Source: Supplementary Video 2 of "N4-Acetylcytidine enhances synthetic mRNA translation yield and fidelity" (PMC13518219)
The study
The authors make synthetic mRNAs in vitro with modified nucleotides, N4-acetylcytidine (ac4C) replacing cytidine or N1-methylpseudouridine (m1Ψ) replacing uridine, put them into cells and compare how they are translated.

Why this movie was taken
ZNF598 is an E3 ligase that ubiquitinates collided ribosomes, so it is used here as a reporter of collisions. Live U-2 OS cells, with both ZNF598 alleles tagged with HaloTag (JFX650 dye, magenta), were transfected with a SINAPs reporter mRNA and imaged by TIRF microscopy. Green spots are translation sites (TLS): scFv-sfGFP bound to nascent SunTag peptides. The mRNAs are tethered to the plasma membrane; the mRNA channel is not among the labelled panels. Top row: ac4C mRNA; bottom row: m1Ψ mRNA. Columns: merge (overlap looks white), TLS, ZNF598-HaloTag, and a plot of ZNF598-HaloTag intensity (AU) over time. The circle appears to mark the translation site followed in each row. One frame every 2 s, 0 to 240 s. Scale bars 2 µm.

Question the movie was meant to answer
Does ZNF598 appear at the circled translation site in each row, when and for how long, and how does its signal compare between the two mRNAs?

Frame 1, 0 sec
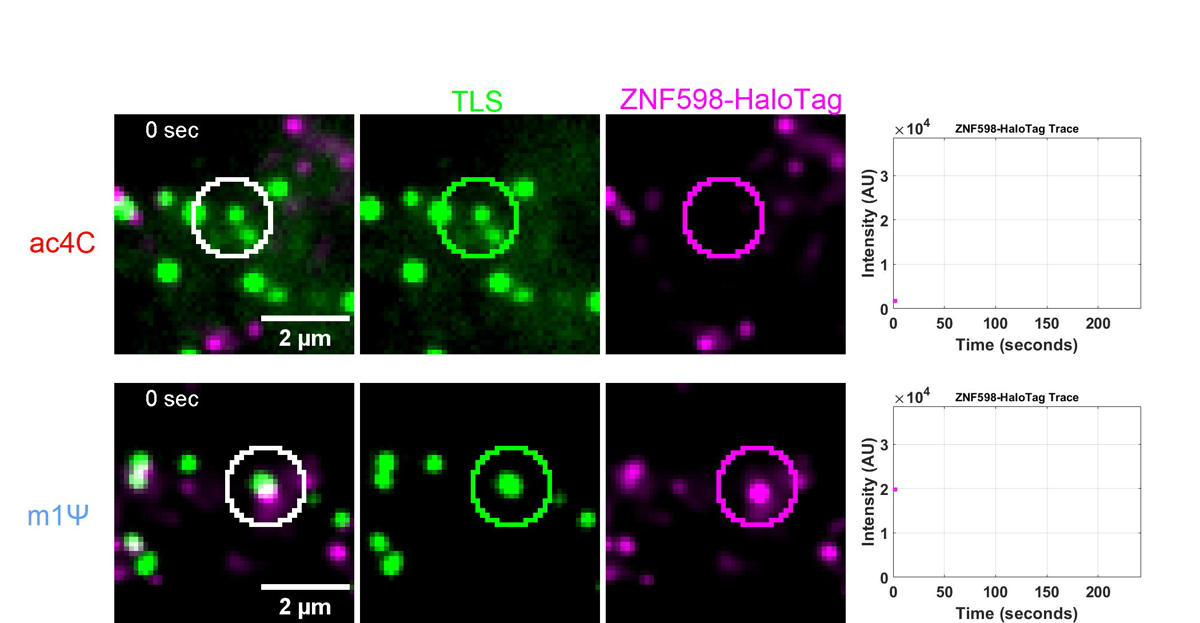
Each SINAPs reporter mRNA is held at the plasma membrane while ribosomes travel along it. As SunTag epitopes emerge from the ribosomes, scFv-sfGFP binds them, so a polysome shows up as one bright translation site. If a ribosome stalls or slows, the one behind can run into it. From other work, ZNF598 recognises the joint 40S–40S surface of such a collided pair and ubiquitinates small-subunit proteins, which starts quality control. ZNF598 is tagged at its own locus, so lasting co-localisation with a translation site suggests that ribosomes are colliding there, and the movie asks whether this differs between ac4C and m1Ψ mRNA.

At the start, both followed mRNAs are being translated, but only one carries ZNF598. The ac4C site holds nascent peptide, with a second, dimmer site close by, and has no visible ZNF598 (about 0.2 × 10⁴ AU). The m1Ψ site already has a ZNF598 spot overlapping it, slightly offset, at about 2 × 10⁴ AU, so recruitment began before filming. Several neighbouring sites lack ZNF598, so translation alone does not visibly recruit it. Some ZNF598 spots lie away from any translation site, perhaps on endogenous mRNAs, so a brief chance overlap is possible and persistence will matter.

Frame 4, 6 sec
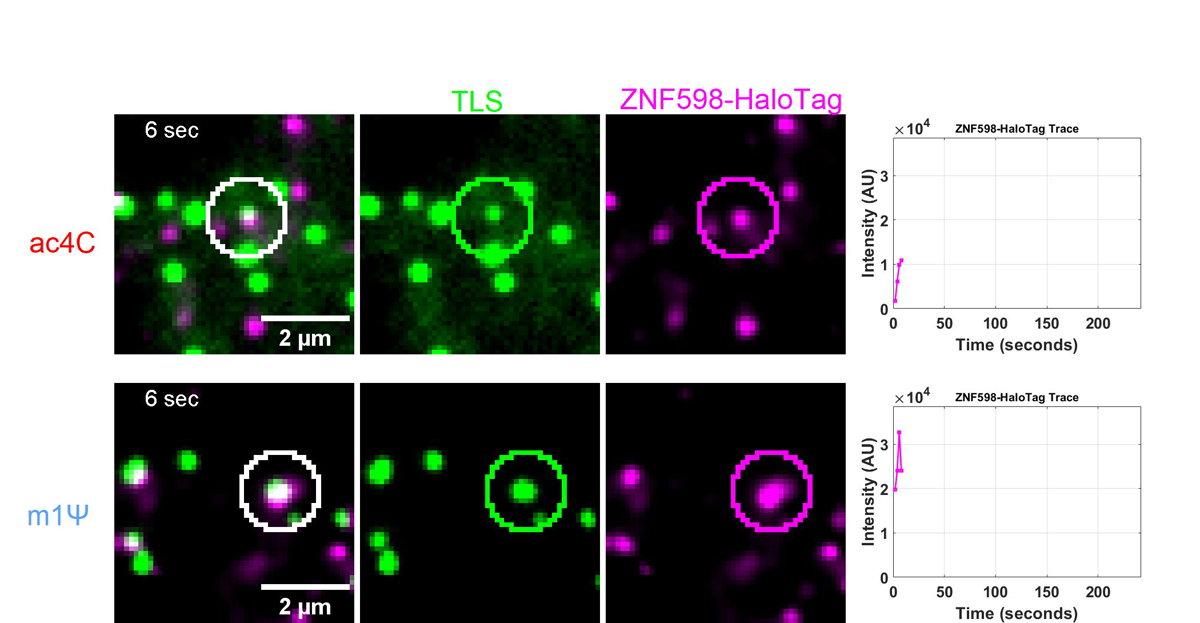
ZNF598 now arrives at the ac4C translation site, so the initial contrast between the two mRNAs lasted only seconds. A faint, slightly offset ZNF598 spot appears at 2 s, then brightens and overlaps the nascent-peptide spot, and its signal climbs from about 0.2 to 1.1 × 10⁴ AU by 6 s. The nascent-peptide signal shows no matching jump, so this probably reflects ZNF598 joining ribosomes already on the mRNA, perhaps at a new collision. Several copies arriving in turn, or one complex settling deeper into the TIRF field, could both give this stepwise rise. Three frames are too few to exclude a passing ZNF598 particle. The second, dimmer site drifts away from the followed one, which suggests a separate mRNA.

The m1Ψ site keeps its ZNF598 throughout, favouring real binding over chance overlap. Its signal peaks near 3.3 × 10⁴ AU at 4 s and returns to 2.4; diffuse ZNF598 nearby at that moment may have added to the peak.

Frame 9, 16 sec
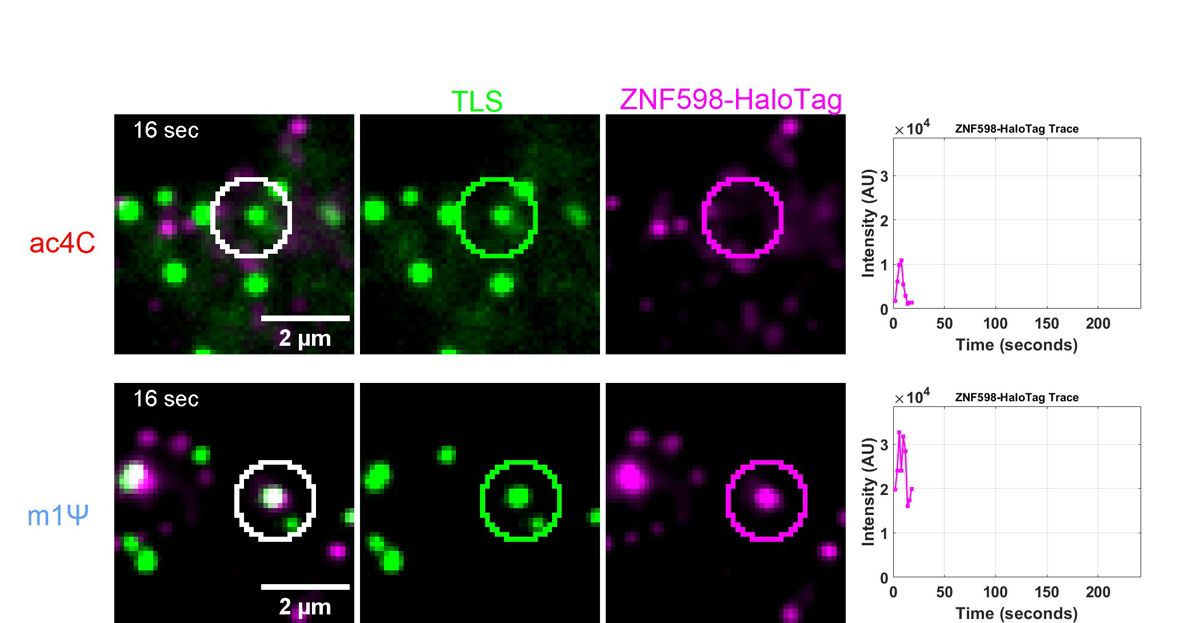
ZNF598 leaves the ac4C translation site within seconds, while the m1Ψ site keeps it. On ac4C, the signal falls from 1.1 to about 0.5 × 10⁴ AU at 8 s and is back near 0.1 by 12 s, so the whole visit lasted under 10 s. The nascent-peptide spot stays as bright or slightly brighter, so the mRNA did not leave the TIRF field or lose most of its ribosomes. This fits a brief encounter, perhaps ZNF598 sampling the polysome or a collision that resolved quickly; a passing particle or dye bleaching remains possible.

On m1Ψ, ZNF598 stays with the nascent peptide in every frame, and the two now overlap more closely. Its signal holds near 3 × 10⁴ AU until 10 s, drops to 1.6 at 12 s and recovers to 2.0, as if some copies left while others stayed or rebound, suggesting continuing or repeated collisions. A neighbouring translation site on the m1Ψ side also carries strong ZNF598, so the followed mRNA is not unique.

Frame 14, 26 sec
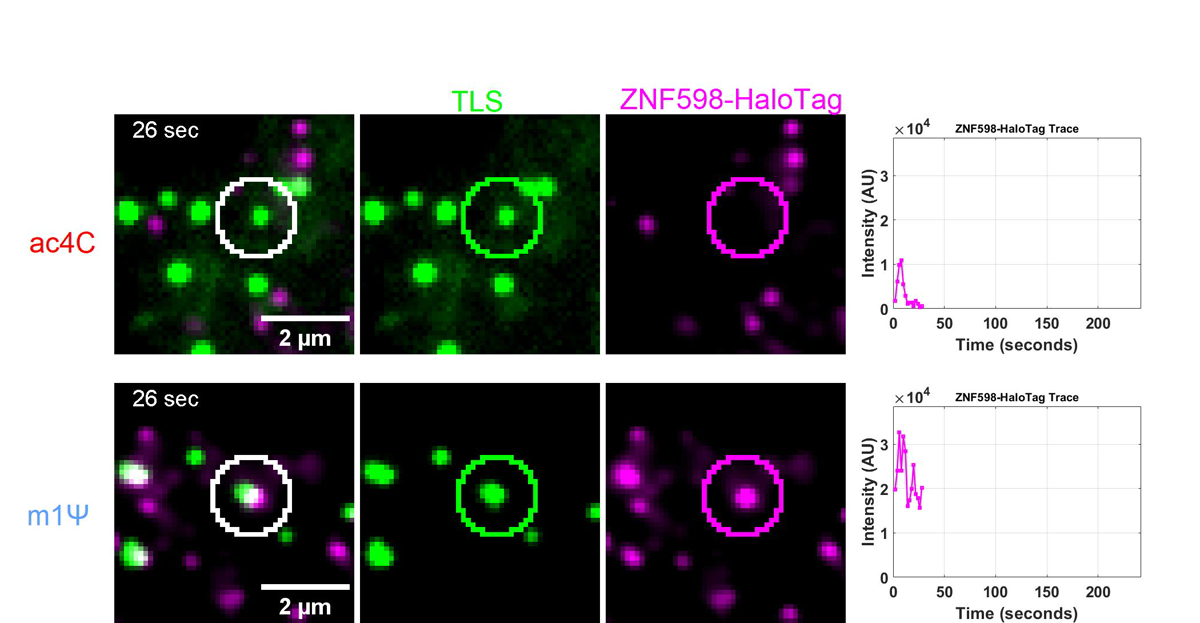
On the m1Ψ mRNA, ZNF598 stays physically associated with the translating polysome. The followed site shifts about half a micrometre while nearby sites hardly move, and ZNF598 moves with it, which is the strongest evidence so far against chance overlap. Its signal fluctuates between about 1.6 and 2.5 × 10⁴ AU, with a diffuse haze contributing to the high point at 18 s, so ZNF598 copies are probably exchanging around a lasting pool of collided ribosomes. A neighbouring m1Ψ translation site that carried ZNF598 at 10 s and was bare at 16 s regains it at 18 s and still has it at 26 s, so ZNF598 also leaves and returns on m1Ψ mRNAs. The small dim site left behind is a separate mRNA without visible ZNF598, so recruitment varies between mRNAs.

On ac4C, ZNF598 does not return: its signal stays at or below about 0.2 × 10⁴ AU, although mobile ZNF598 spots pass nearby. The nascent-peptide spot persists, so its polysome probably presents few lasting collisions now.

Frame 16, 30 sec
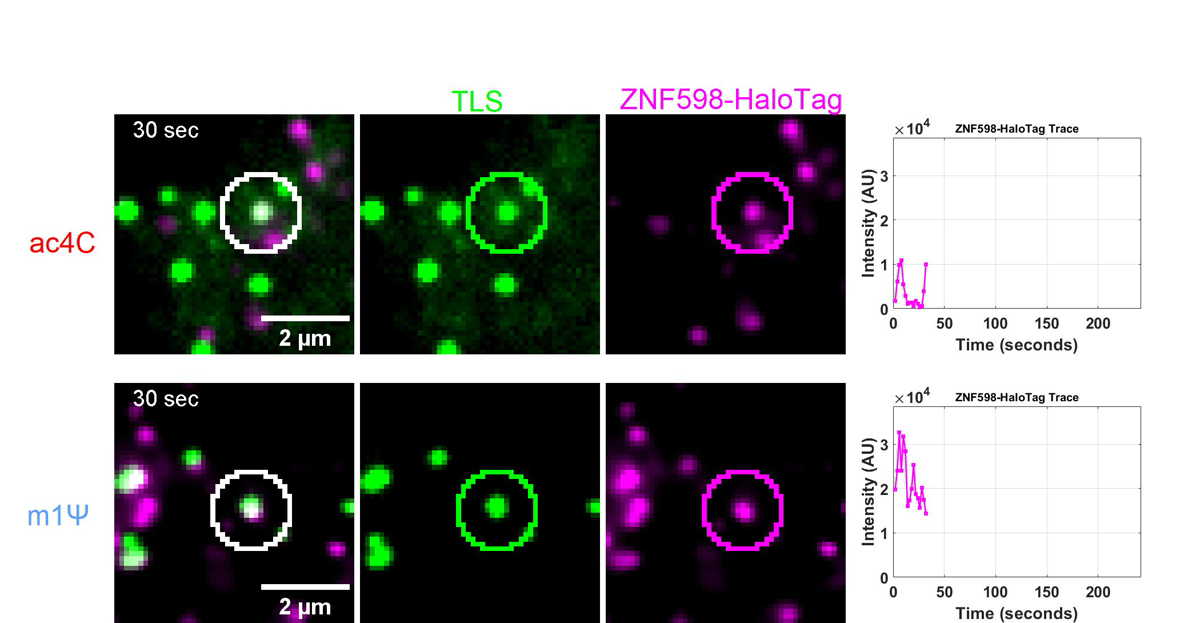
ZNF598 returns to the ac4C translation site about 16 s after its first visit ended. It is faint at 28 s (about 0.4 × 10⁴ AU) and forms a distinct spot on the nascent peptide by 30 s (about 1.0), close to the first peak of 1.1. Two similar peaks at one site make a passing particle less likely and suggest that similar, small numbers of ZNF598 bind each time, perhaps as a new collision forms. The nascent-peptide spot hardly changes, so the polysome was probably there throughout. A second, diffuse ZNF598 patch lies just beside it, so some signal could still come from mobile ZNF598.

The m1Ψ site keeps its ZNF598, which again moves with the nascent peptide as the site shifts by about a third of a micrometre. Its signal slips to about 1.4 × 10⁴ AU, its lowest yet, so some copies may have left or bleached. The two mRNAs now differ more in how long ZNF598 stays than in whether it binds.

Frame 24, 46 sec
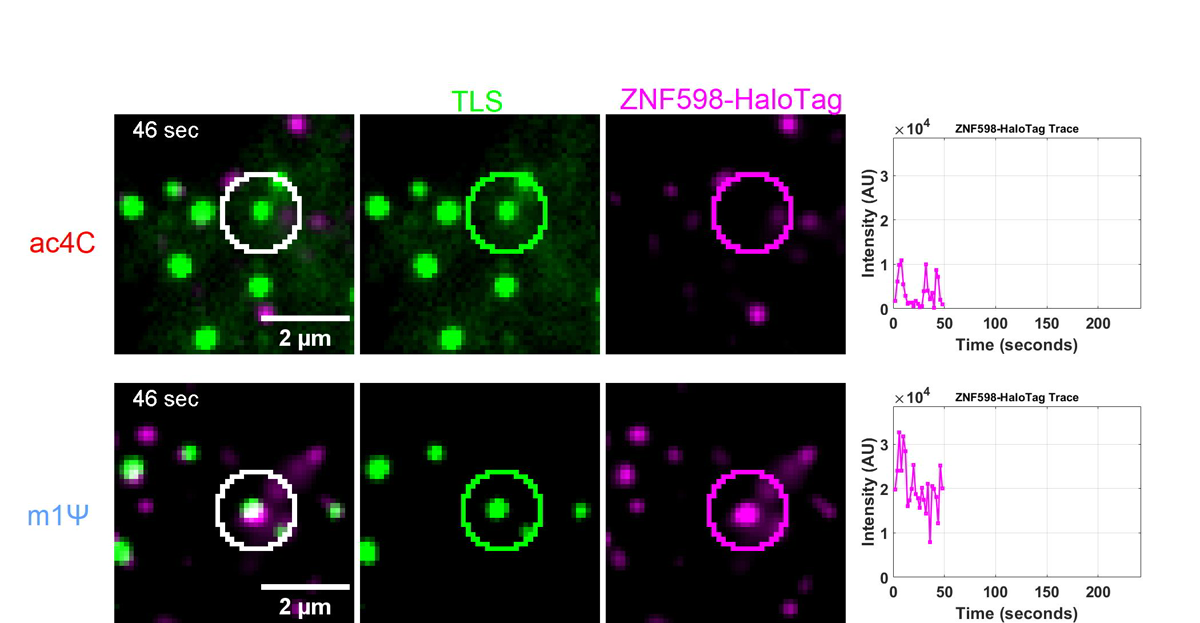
ZNF598 leaves the ac4C polysome again, makes a third short visit and leaves once more. Its signal falls from 1.0 to about 0.4 × 10⁴ AU by 32 s and reaches baseline at 38 s, returns to about 0.9 at 40 s as a distinct spot on the nascent peptide, and is nearly gone by 44–46 s. Because the nascent-peptide spot persists, the site is still there. Three visits with similar peaks make repeated binding of a few ZNF598 copies likelier than chance passage, probably at collisions that form and clear quickly, though brief sampling of the polysome would look alike.

On m1Ψ, the ZNF598 signal dips twice, to about 0.8 at 34 s and 1.2 at 42 s, and each time is back above 2 two seconds later; otherwise it stays near 2 through 46 s. The nascent peptide dims only about a tenth at the first dip, so the change is mostly in ZNF598. Bleaching alone cannot explain such recovery; exchange or movement in the TIRF field could. This weakens my suggestion of steady loss at 30 s. Diffuse ZNF598 beside the site may inflate the 2.5 reading at 44 s.

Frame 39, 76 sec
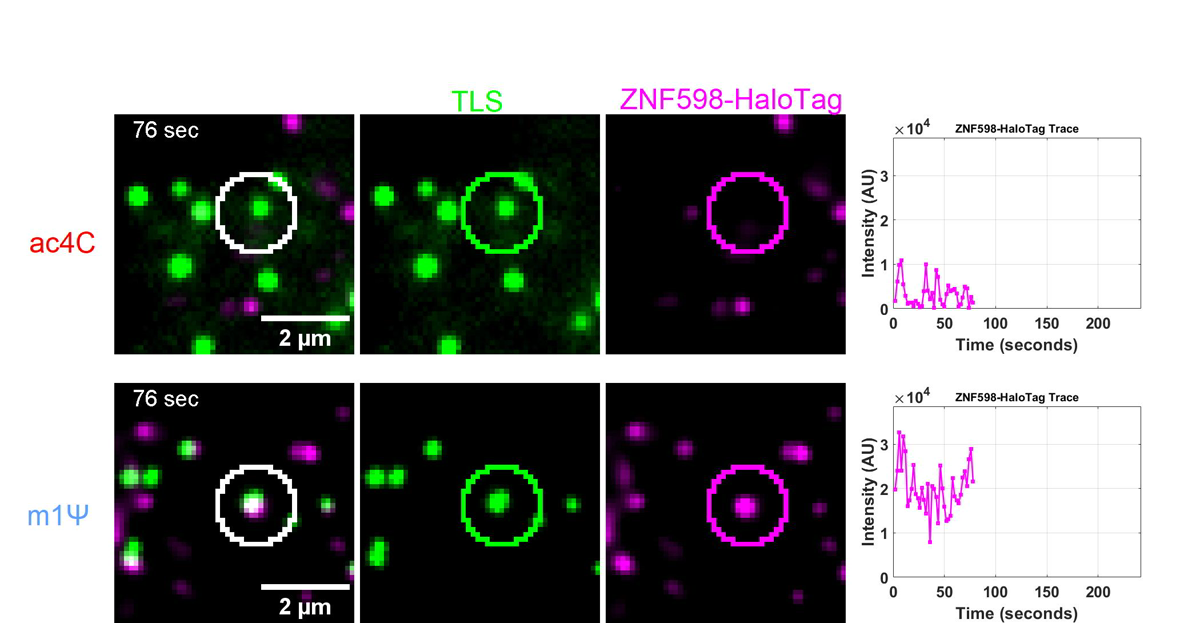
The m1Ψ polysome rebuilds its ZNF598 load, while the ac4C polysome gets only weaker, passing contacts. On m1Ψ, the signal falls to about 1.3 × 10⁴ AU at 50–52 s, then climbs unevenly to about 2.9 by 74 s, close to its early peak, with a compact ZNF598 spot on the nascent peptide throughout. The nascent-peptide signal shows no comparable rise, so additional ZNF598 is probably joining or replacing copies on existing ribosomes, as expected if collisions persist or keep forming.

On ac4C, a faint ZNF598 spot sits on the nascent peptide through much of 50–60 s. Its signal stays near 0.3–0.5 for that time, falls, briefly returns at 68–70 s and is almost gone at 76 s. These peaks are half the earlier ones, so perhaps fewer copies bind, though bleaching could contribute. The polysome remains.

Residence also varies among m1Ψ mRNAs: one neighbouring site carries strong ZNF598 from 60 to 70 s, brightest at 66 s, and has lost most of it by 72 s, so passing visits are not unique to ac4C.

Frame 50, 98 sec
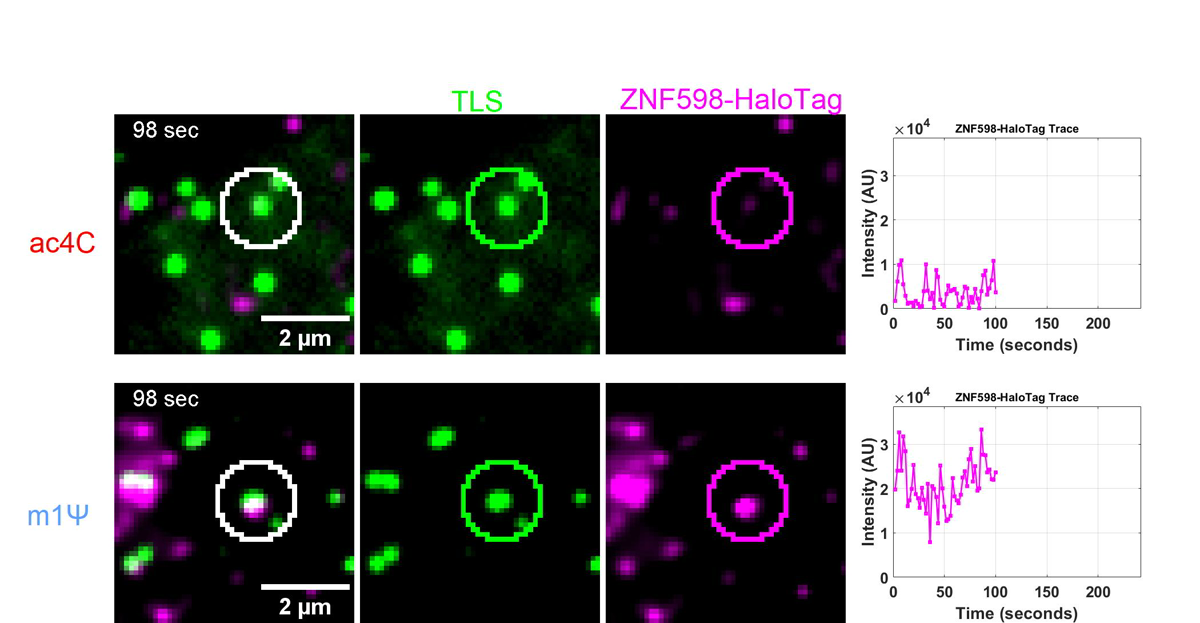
ZNF598 rebinds the ac4C polysome with full-sized peaks, so the weaker contacts before 76 s were not a steady decline. Faint contacts near 0.4 × 10⁴ AU come at 78 and 84 s, the latter offset from the nascent peptide, before a distinct spot forms on it at 86 s and reaches about 0.85 at 88 s. It dips to 0.3 at 90 s, climbs to about 1.1 by 96 s, matching the first peak, and falls to about 0.4 at 98 s. This weakens my earlier suggestion that bleaching lowered the peaks; small numbers of ZNF598 probably keep binding and leaving as short-lived collisions form and clear.

On m1Ψ, ZNF598 never leaves. Its signal reaches about 3.3 at 84 s, equal to the early maximum, then settles near 2.4, consistent with exchange on a lasting collided pool. A dim translation site beside it shows no clear ZNF598.

From 88 s, a large ZNF598 accumulation covers neighbouring m1Ψ sites. It is broader than a single polysome spot, so it may be a ZNF598-rich cluster or cytoplasm entering the TIRF field rather than collisions on one mRNA.

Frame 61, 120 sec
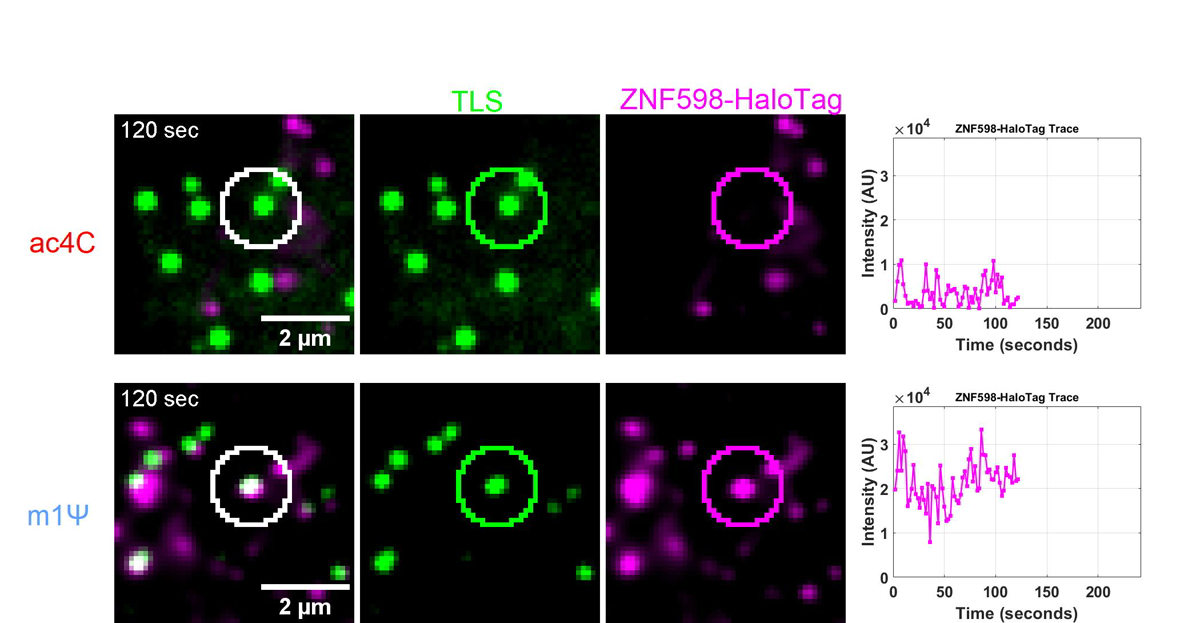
ZNF598 completes its longest ac4C visit so far, then leaves, while the m1Ψ polysome holds its load. On ac4C, the signal recovers to about 0.75 × 10⁴ AU at 100 s, a faint spot remains on the nascent peptide at 102–104 s with readings of 0.5–0.7, and by 106 s it is back near baseline. The bout that began at 86 s has therefore lasted nearly 20 s with dips, so it may be several short bindings in succession or one slower-clearing collision. The polysome persists, and mobile ZNF598 passing close by at 116–120 s does not form a spot on it, so proximity alone is not enough for stable binding.

On m1Ψ, ZNF598 stays between about 1.8 and 2.75 and follows the nascent peptide as the site shifts by about half a micrometre at the end, consistent with exchange on lasting collisions. The dim neighbouring site moves away, as expected for a separate mRNA.

The large ZNF598 accumulation has lasted over 30 s while translation sites beside it rearranged. This favours a lasting ZNF598-rich cluster over a brief influx of cytoplasm.

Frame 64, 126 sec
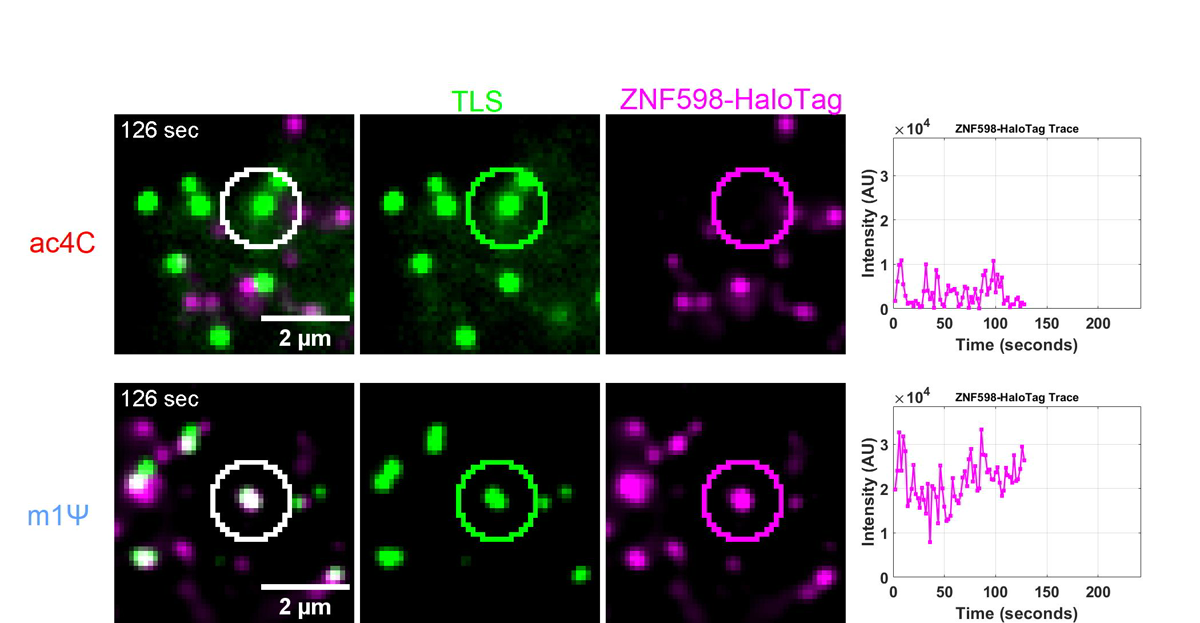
The ac4C polysome is in a ZNF598-free gap, while the m1Ψ polysome keeps a high load. On ac4C, the ZNF598 signal stays within about 0.3 × 10⁴ AU of baseline and no spot forms. The nascent peptide persists, and at 126 s it looks brighter within a diffuse haze, probably scFv-sfGFP in cytoplasm entering the TIRF field rather than a sudden gain of ribosomes. Loss of the polysome or of focus therefore does not explain the missing ZNF598. A neighbouring ac4C site has a ZNF598 spot against its edge at 124–126 s, but the offset leaves binding uncertain.

On m1Ψ, ZNF598 rises from about 2.2 to 2.9 at 124 s, then reads 2.6, within its earlier fluctuations, and its overlap with the nascent peptide tightens. Two neighbouring m1Ψ sites come together, and ZNF598 becomes strong on them at 124 s. At 126 s the pair looks elongated, with ZNF598 concentrated toward one end, so perhaps only one of the two mRNAs carries it.

